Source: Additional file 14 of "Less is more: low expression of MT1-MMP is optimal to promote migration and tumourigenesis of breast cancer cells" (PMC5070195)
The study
The authors make human breast cancer cell lines that stably express different amounts of the membrane protease MT1-MMP, and compare their matrix degradation, migration, viability, behaviour in 3D culture, and behaviour in chicken embryos.

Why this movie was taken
It belongs to the test of injected cells in a living embryo. MCF-7 MT1-MMP C3 cells (the low-expressing line, about 11-fold MT1-MMP mRNA over parental MCF-7) carrying zsGreen (green, fills the cytoplasm) were injected into the blood vessels of the chorioallantoic membrane (CAM) of a chicken embryo (day 13 in the caption, day 14 in the methods) and imaged 24 h later. Lectin-rhodamine (red) labels the vessels; the stroma lies beneath the CAM capillary bed. Single panel, real-time Nikon A1R+ confocal with resonant scanner. The focus was moved by hand, so changes between frames can reflect depth rather than movement; no clock or depth is given. Scale bar 100 µm.

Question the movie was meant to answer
24 h after injection, where does a cancer cell lie relative to the labelled vessels and the stroma, and what shape does it have?

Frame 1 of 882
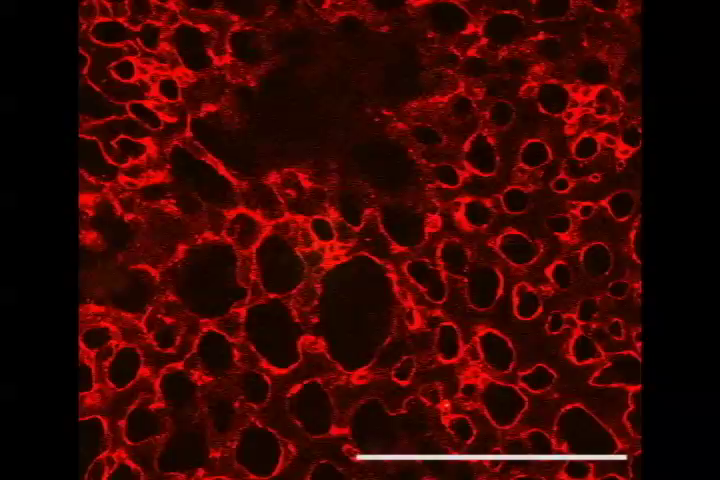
The capillary plexus of the chorioallantoic membrane, the embryo's gas-exchange surface, fills this plane. It is less a tree of tubes than a thin, nearly continuous sheet of blood space, perforated by tissue pillars. In this model injected lectin-rhodamine marks the luminal face of endothelium (PMC6756237), so the bright rims are probably endothelium wrapping each pillar. The spaces between rims carry a faint haze, perhaps lectin still in plasma, whereas the enclosed islands are darker, as expected for unlabelled tissue outside the blood. Most islands are roughly 5–15 µm wide, and some reach about 40 µm long, so channel width varies considerably across the bed.

Beneath this sheet lies the stroma. Other injected breast cancer cells arrest in these capillaries and push protrusions through the endothelium to leave (PMC6756237). MT1-MMP cleaves fibrillar collagen and activates proMMP-2 (PMC6630478), so the experiment asks where low-expressing MCF-7 cells lie after 24 h.

Only a barely detectable trace of zsGreen shows, beside a lectin-dense knot between large pillars, so this plane cannot yet say whether a cell is trapped or extravasated. The plexus looks largely complete, except for a dark, poorly labelled area about 60 µm across. There the sheet may dip out of focus, or tissue or an unseen cell may displace it; this single plane does not show vessel damage.

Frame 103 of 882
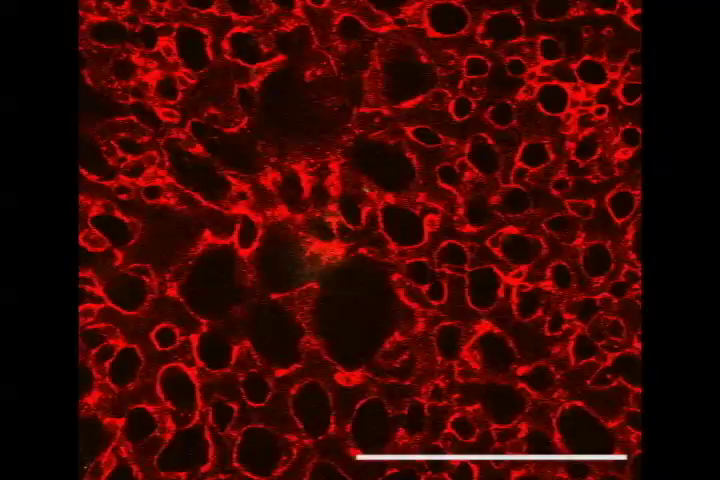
Blood is moving through the plexus. A lectin-rimmed oval body about 6 by 12 µm, probably a blood cell, first sits in a narrow channel, then slips free and is carried about 37 µm between the pillars before stopping at a lectin-bright junction. Late in the interval a second rimmed body enters far from the MCF-7 cell, covers about 30 µm within two frames, then slows and deforms around a pillar. Such quick travel along channels is transport by flow, not a focus change.

The zsGreen-labelled MCF-7 cell meanwhile gives its first clear hint: a faint, blurred glow roughly 20 µm across, beside the densely lectin-labelled knot between two of the largest pillars. Blur this soft suggests that most of the cell lies above or below this plane, and overlap with a pillar doesn't yet place it outside the vessels.

Other changes come mainly from focus, mostly late in the interval: some pillars lose their endothelial rims while others gain them, and endothelium appears in much of the formerly dark patch, supporting an uneven sheet rather than a gap in the bed. The focus direction is unknown, so the glow cannot show whether the cell lies in the stroma.

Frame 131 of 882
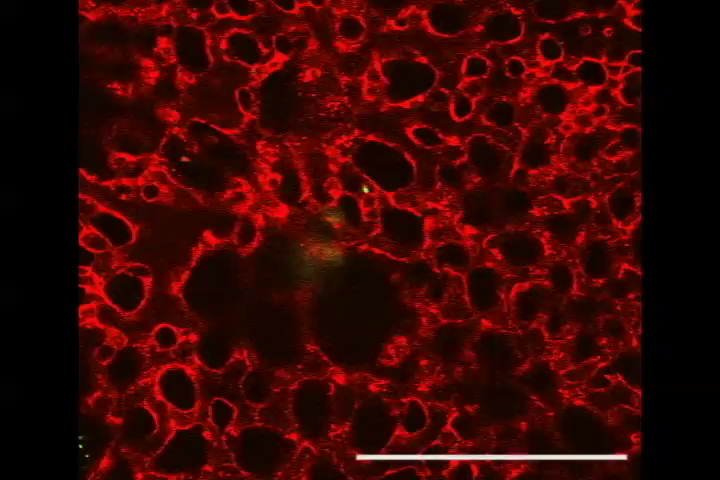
The MCF-7 cell is probably closer to focus now: its zsGreen glow strengthens gradually in the same place, and a second soft patch about 8 µm wide emerges roughly 15 µm away, beside a small pillar. The two could be parts of one irregular cell meeting this plane at different heights, or two cells; no continuous cytoplasm joins them yet. Lectin weakens at the knot and around the neighbouring large pillars as the glow grows, so much of the cell probably lies toward one face of the capillary sheet. Whether that is the stromal face remains unknown.

The plexus is still perfused. The second lectin-rimmed body works past the pillar that slowed it and travels on between pillars for more than 100 µm, at roughly 6–9 µm per frame, while the tumour cell's glow stays where it is.

A sharp speck, 2–3 µm across, brightens in place beside a large oval pillar, about 30 µm from the main glow. It could be a protrusion tip, a shed tumour-cell fragment or an autofluorescent granule; similar specks occur far away, so its link to the cell is weak. Pillar rims sharpen in some areas and fade in others, as expected when a focal plane crosses an uneven plexus.

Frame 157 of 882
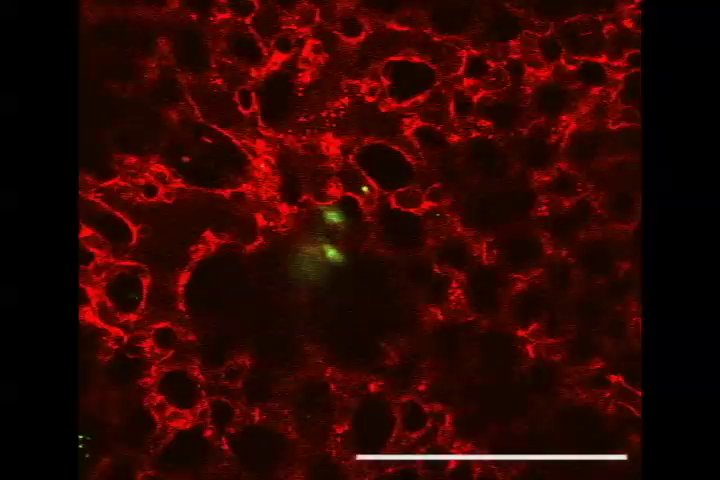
The zsGreen-filled MCF-7 cell now shows its first distinct parts, as the focus reaches one face of the capillary sheet. Two compact cytoplasmic regions, each roughly 4 by 6 µm and about 14 µm apart, brighten and sharpen in place: one beside the small pillar, the other where the lectin-labelled knot had been. A wider haze beside the second suggests that more cell body still lies out of plane. They could be two projections of one cell reaching toward the plexus, but a dark gap separates them, so two cells remain possible.

Lectin fades across much of the surrounding bed, and many pillar rims disappear while remaining endothelium looks patchier, as if its walls were being grazed. The sharpest zsGreen thus appears where labelled blood space is ending, which favours a cell at the plexus margin and perhaps partly outside it. Depth direction is still unknown, so stromal entry isn't established. The small speck stays put, with no visible bridge to either region.

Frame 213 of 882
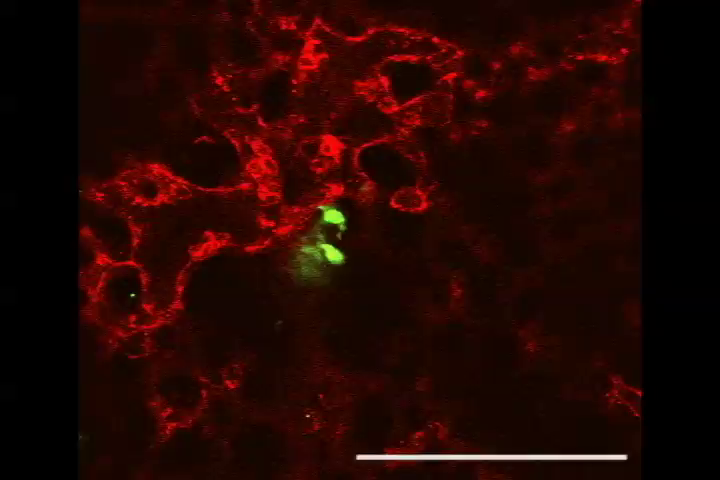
The two zsGreen regions now look more like lobes of one irregular MCF-7 cell. Dim cytoplasm joins them along one side and a thin strand edges the other, leaving a dark space between that could be the nucleus, a vacuole or host tissue the cell wraps around. The lobes brighten early and then hold position, while the links emerge later. With the hazy body beside the second lobe, the whole spans about 20 by 30 µm.

The capillary sheet has largely left focus across half the field. What remains are wider, connected blood spaces bounded by endothelium, perhaps small vessels serving the plexus, so the focus is probably moving toward the stroma. One lobe abuts this lectin-labelled border, but the rest faces unlabelled tissue and no endothelial rim encloses the cell. That strengthens the case for a cell at least partly outside the vessels, though its rear could still be in a capillary. The nearby speck fades as the cell brightens, making a protrusion tip less likely.

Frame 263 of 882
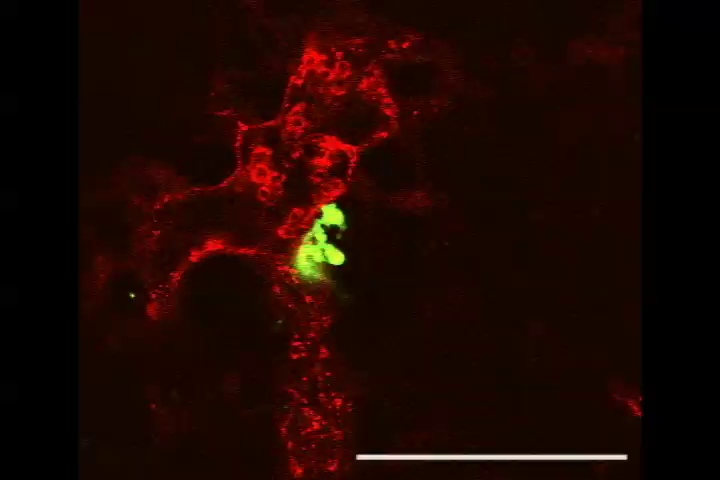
The MCF-7 cell now reads as one continuous, irregular body beside a vessel junction. Zs­Green first fills the bridge between the lobes, then the hazy lower body sharpens, giving a C-shaped section about 20 by 30 µm. Its notch opens away from the labelled branches, and small dark holes could be vacuoles or gaps between protrusions.

As the capillary plexus drops out of focus, a straight vessel about 25 µm wide gradually emerges below it. Its speckled lectin suggests a wall cut tangentially. It is probably a feeding or draining vessel, supporting a focus moving toward the stroma. The cell's lower end meets this vessel, while its upper part touches the plexus branches, so some tissue that looked vessel-free last time merely overlay a vessel. That weakens the case for extravasation: the cell could be lodged at the junction, crossing the wall or hugging it outside. Its notched side still has no lectin rim, which favours partial exit.

Lectin-rimmed rings, 6–8 µm across, in nearby branches may be adherent blood cells or folded endothelium.

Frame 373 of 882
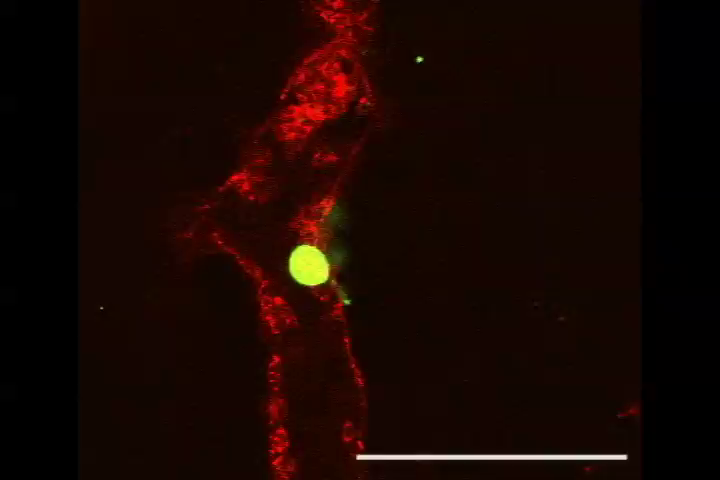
The MCF-7 cell now appears to straddle the vessel wall, as a cell caught partway through extravasation would. As the focus deepens, the speckled vessel surface resolves into two lectin-lined walls about 30 µm apart with a dark lumen between them, and the hazy lower body becomes a smooth, zsGreen-filled sphere about 15 µm across inside that lumen, against one wall. The lobes blur and fade on the other side of that wall. They were joined to the sphere in shallower planes, which favours one cell with a rounded intravascular rear and an irregular outer part. A thin process, about 11 µm long, comes into focus unbroken from the sphere, then dims; its tip lies 2–4 µm beyond the lectin-labelled wall. It is probably a protrusion reaching into perivascular matrix, and it is a direct sign of one cell on both sides. Other breast cancer cells in this membrane also send protrusions through the endothelium into stroma (PMC6756237).

This strengthens the case for partial exit, which I had weakened last time. Endothelium folded over the cell, or two touching cells, remain possible. The clustered lectin-rimmed rings stay within the vessel, favouring adherent or stalled blood cells.

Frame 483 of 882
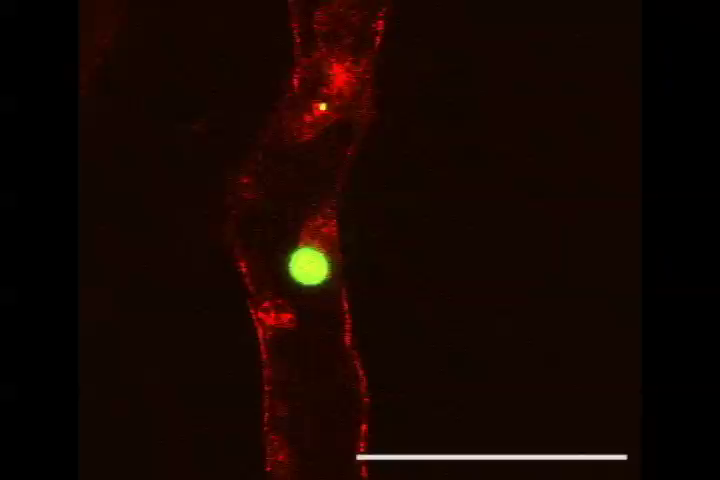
The MCF-7 cell's rounded part hangs in the lumen of a vessel too wide to trap it by size: the sphere is about 15 µm across, while the lectin-lined walls stand roughly 32–37 µm apart. It keeps its position, which adhesion or a continuous link to the outer lobes would explain. Stopped blood would leave it just as still; cells were carried through the plexus earlier, so the circulation as a whole was running, but flow in this vessel isn't shown. The lobes and the thin process fade first, leaving only the sphere, so the extravascular part lies in shallower planes and the rear reaches deeper into the vessel.

Here the sphere no longer lies flush with the wall; a dim gap of about 3 µm separates them, bridged on one side by a lectin-labelled wedge. That wedge could be folded endothelium or adherent blood cells helping to hold it. Partial extravasation still fits best, though two touching cells remain possible.

The side branch also drops out, leaving smoother walls. A new zsGreen-channel speck within the intravascular lectin clump could be tumour-cell debris or an autofluorescent granule.

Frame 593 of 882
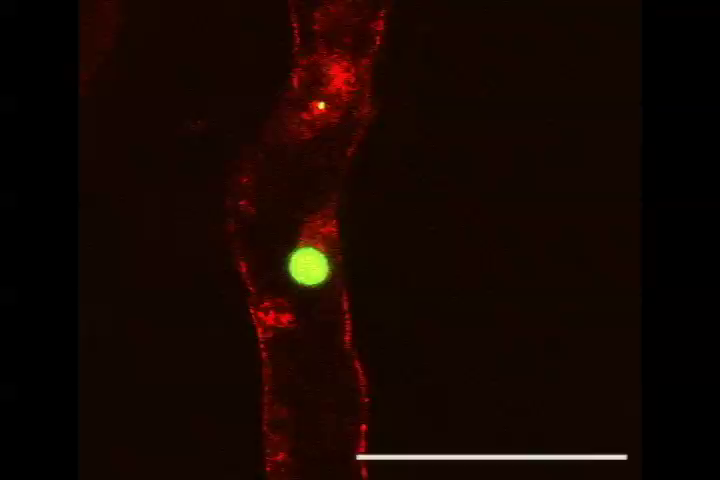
The MCF-7 cell's rounded part stays fixed in the lumen while neighbouring material moves. With the focus almost held, its centre keeps within about 0.3 µm, as steady as the vessel walls, whereas the large lectin-labelled clump farther along the lumen and the bright speck inside it sway to and fro by 1–2 µm. Pulsing blood or loose attachment could move the clump, so the vessel's contents are not all frozen in place. A cell that does not sway with them is probably held, whether by adhesion, its outer lobes or the lectin-labelled wedge, which keeps contact with it. No blood cell is seen passing through this lumen, however, so the strength of flow past the cell is unknown. The ringed clump on the opposite wall shifts less than the large one.

The cell's section remains about 15 µm across with a smooth edge and no blebs. zsGreen is too bright on this display to show whether it fills the cell evenly or to reveal a nucleus, and rotation would also be hidden. The recording is real-time and probably brief, so stillness says little about slow crawling. Partial exit still rests on the shallower planes.

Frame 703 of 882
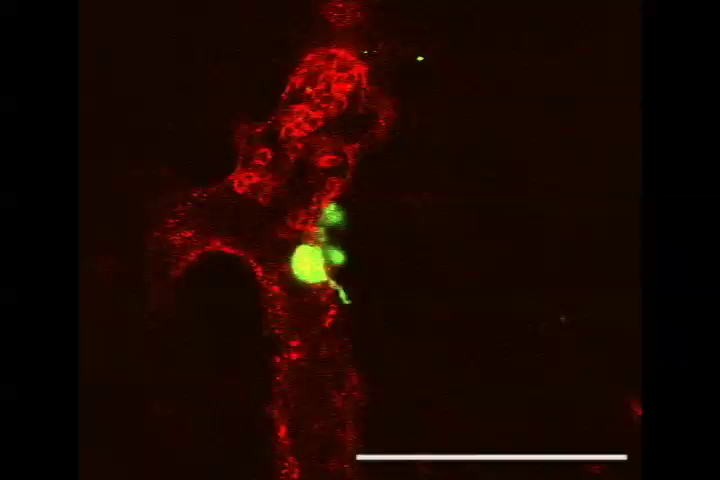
The MCF-7 cell's intravascular and outer parts meet again at the vessel wall, as the focus returns toward the capillary plexus. The rounded part first becomes slightly oval, then loses its smooth outline and flattens on the side facing the wall, closing the gap seen in deeper planes. From that side a thin process, about 12 µm long, comes into focus before the two outer lobes, so it lies deeper than they do. A narrow zsGreen strand now runs from the rounded part toward the farther lobe, favouring one cell over two.

This largely reverses the earlier sequence at the same sites, so depth explains it better than protrusion growth, and the cell probably kept its shape between passes. Lectin is interrupted where the cell meets the wall, as expected at a crossing point, although patchy labelling or folded endothelium could look alike. Partial extravasation gains support. The side branch also returns, and the intravascular clump resolves into lectin-rimmed rings, favouring packed blood cells over a solid plug.

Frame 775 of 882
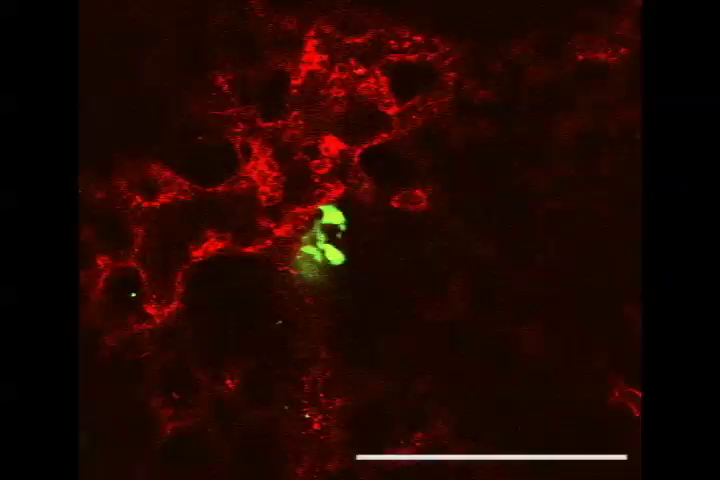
The MCF-7 cell's outer part lies in planes between the larger vessel and the capillary sheet, so its partial exit, if real, leads sideways or back toward the plexus rather than down into deep stroma. As the focus rises, slowly and then quickly at the end, the thin process fades first. The rounded rear breaks into a hazy, streaked section while the vessel's speckled near wall is being grazed, and both are fading once plexus branches return. The two lobes, each about 6 by 10 µm, sharpen there, joined by a narrow, beaded zsGreen bridge. Midway, the lobes and the body form one continuous zsGreen outline, the firmest sign on this pass that they are one cell.

The dark space between the lobes opens to the outside, so it is more likely a gap between protrusions than a nucleus. The notched outline resembles the first pass, as expected if the cell kept its shape over this short recording. No lectin borders the notch, but the upper lobe abuts a labelled branch, so a cell wedged in a poorly labelled capillary mouth remains possible. Ringed bodies in the branches stay put until the focus leaves them, favouring adherent or stalled blood cells.

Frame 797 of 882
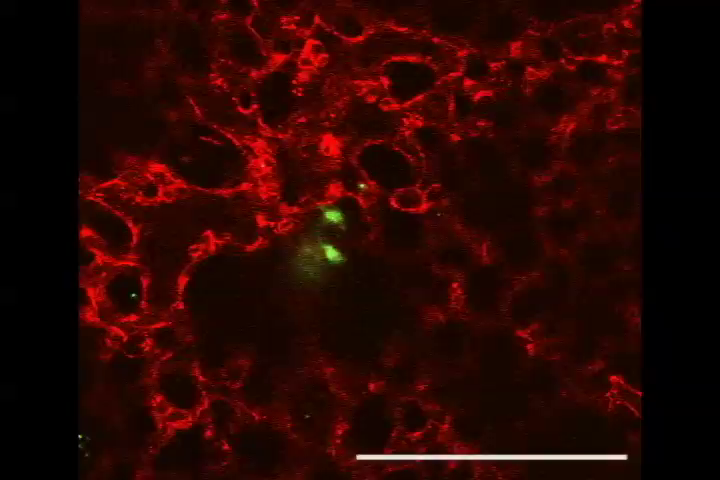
The MCF-7 cell reaches up toward the capillary plexus with two separate projections, and most of its cytoplasm lies deeper. As the focus keeps rising, fastest at the end, the beaded bridge and streaked rear fade first, while the lobes narrow in place to tips about 4 by 7 µm in section and 14 µm apart. This reverses the first pass, so the narrowing is better explained by sectioning than by retraction.

Pillar rims close and capillaries return across much of the field just as the lobes dim. The outer part therefore lies mainly at the plexus's stromal face, its tips perhaps entering the sheet. The upper tip abuts labelled endothelium and the lower faces unlabelled space, but neither has a complete lectin rim, so perivascular tissue and a poorly labelled capillary both remain possible.

The speck beside the oval pillar reappears at its earlier site without a visible bridge, favouring a fixed granule or fragment over a protrusion tip.

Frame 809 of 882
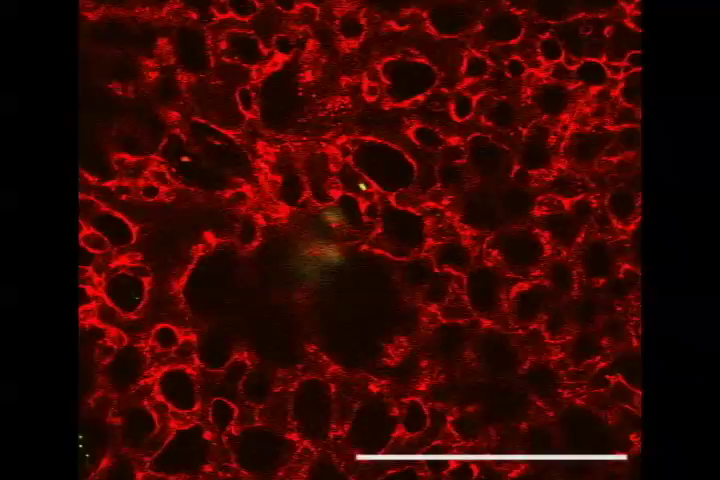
The MCF-7 cell's two projections end at about the underside of the capillary sheet, rather than passing through it. As the focus keeps rising, zsGreen dims steadily and blurs in place at both tips, while endothelial rims close around pillars across most of the bed. The tips keep their spacing, so this is the cell leaving focus, not retracting.

Lectin-labelled endothelium now emerges over the lower tip, in the narrow strip between two large dark areas, where the knot lay in the first pass. One plane deeper that tip faced unlabelled space; a capillary lies just above it. The tip could press on that capillary from the stromal side or enter it from below, and the overlapping blur cannot separate these. The upper tip's haze borders a small pillar, again without a complete rim of its own.

The nearby speck sharpens as the cell fades. It shows in both channels, as it did on the first pass, but so does bright zsGreen-filled cytoplasm, so this does not separate an autofluorescent granule from a tumour-cell fragment.

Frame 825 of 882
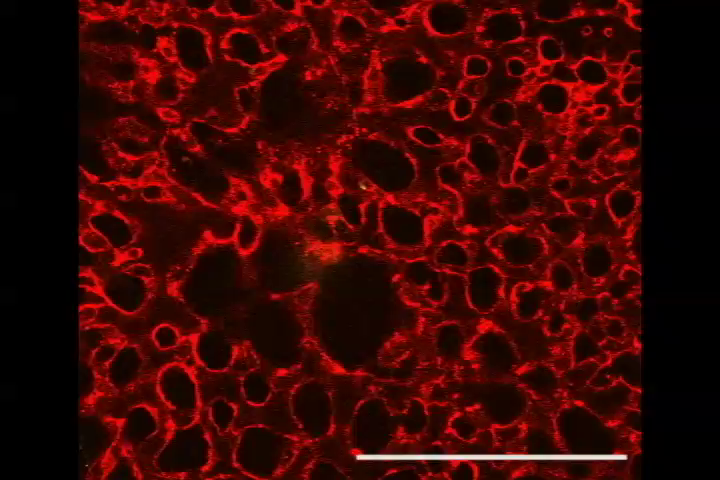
The capillary sheet now roofs over the MCF-7 cell, so no zsGreen-filled part appears to pass through it here. As the focus keeps rising, the lower tip fades to a trace while a lectin-labelled knot about 12 µm wide strengthens in its place. The knot is probably endothelium where capillary channels meet, though lectin could also bind sugars on a tumour-cell surface exposed to blood. Speckled endothelium likewise replaces much of the upper tip. This favours tips pressing on the sheet's stromal face, but entry from below remains possible. The faint haze spreading over the adjoining pillar is probably blur from cytoplasm deeper down.

Thin endothelial strips gradually divide the broad dark area beside the cell into separate pillars. Its unlabelled tissue is therefore probably where pillar bases merge with stroma, giving the cell's notched side a plausible perivascular setting. Rims also close across the bed, with no sign that endothelium is remodelling around the cell.

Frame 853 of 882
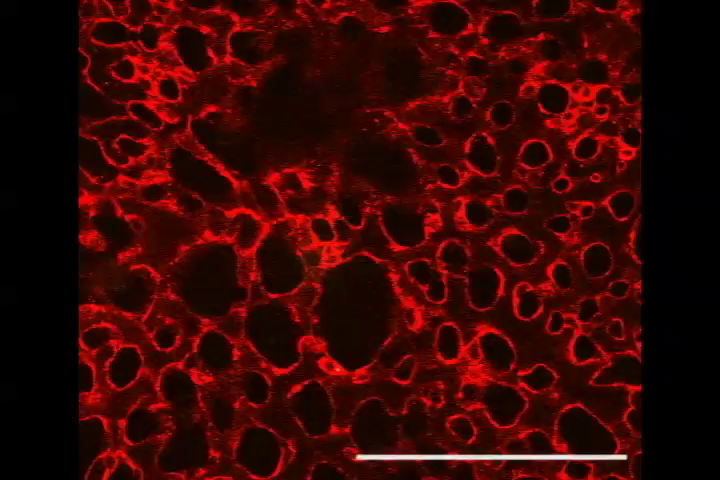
The capillary sheet's lectin-labelled endothelium continues over the MCF-7 cell, and nothing here suggests that the cell has broken through it, although lectin cannot show whether endothelial junctions are sealed. As the focus keeps rising, zsGreen fades to almost nothing, while the lectin-labelled knot outlasts it and resolves into a mesh of thin strands and small loops. That favours endothelium at a capillary meeting point and weakens my idea of lectin on the tumour-cell surface. A small pillar about 8 µm wide gains a nearly closed rim just beside the site of the upper tip, and endothelium covers the site itself. That tip therefore probably ends below a capillary next to the pillar, though the planes cannot show how closely it presses.

Beside the cell, the pillars that had merged in the dark area separate, the nearest closing first, supporting a shared stromal base.

Farther away, a dark patch roughly 60 µm wide gradually returns and the oval pillar loses its rim. Endothelium filled much of this patch in deeper planes, so the uneven sheet probably dips below focus here rather than having lost vessels.

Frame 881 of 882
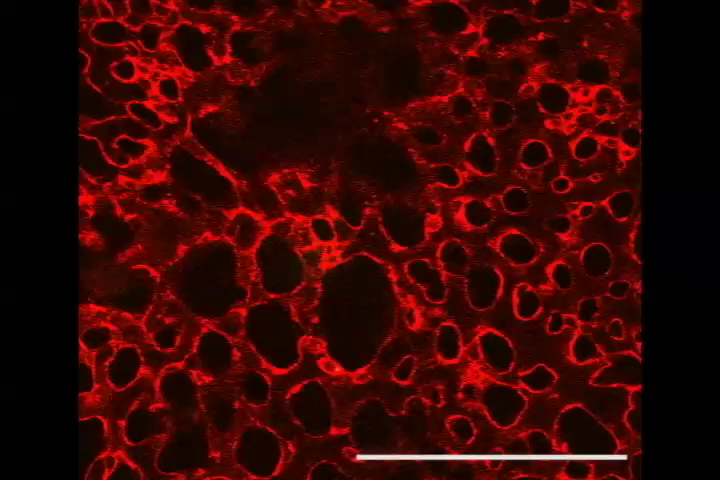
Blood probably still moves in the plexus. With the focus almost still, the lectin-labelled blood space flickers along a branching set of channels some 70 µm from the MCF-7 cell, largely the same routes as at the movie's start, while the endothelial rims hold their shape. The endothelial mesh above the cell barely changes, and a bare trace of zsGreen lingers beside it, probably blur from below. Endothelium closes over the upper end of the adjoining large pillar, as expected if that pillar tapers with height.

Across both passes, the best reading is a cell beneath the plexus, straddling the wall of a larger vessel: a smooth, rounded rear about 15 µm across in the lumen, and a two-lobed outer part with a thin process, probably in perivascular stroma. That fits partial extravasation at 24 h, although two touching cells or folded endothelium remain possible. The matching passes show position, not progress, and one cell cannot show whether MT1-MMP opened the way.

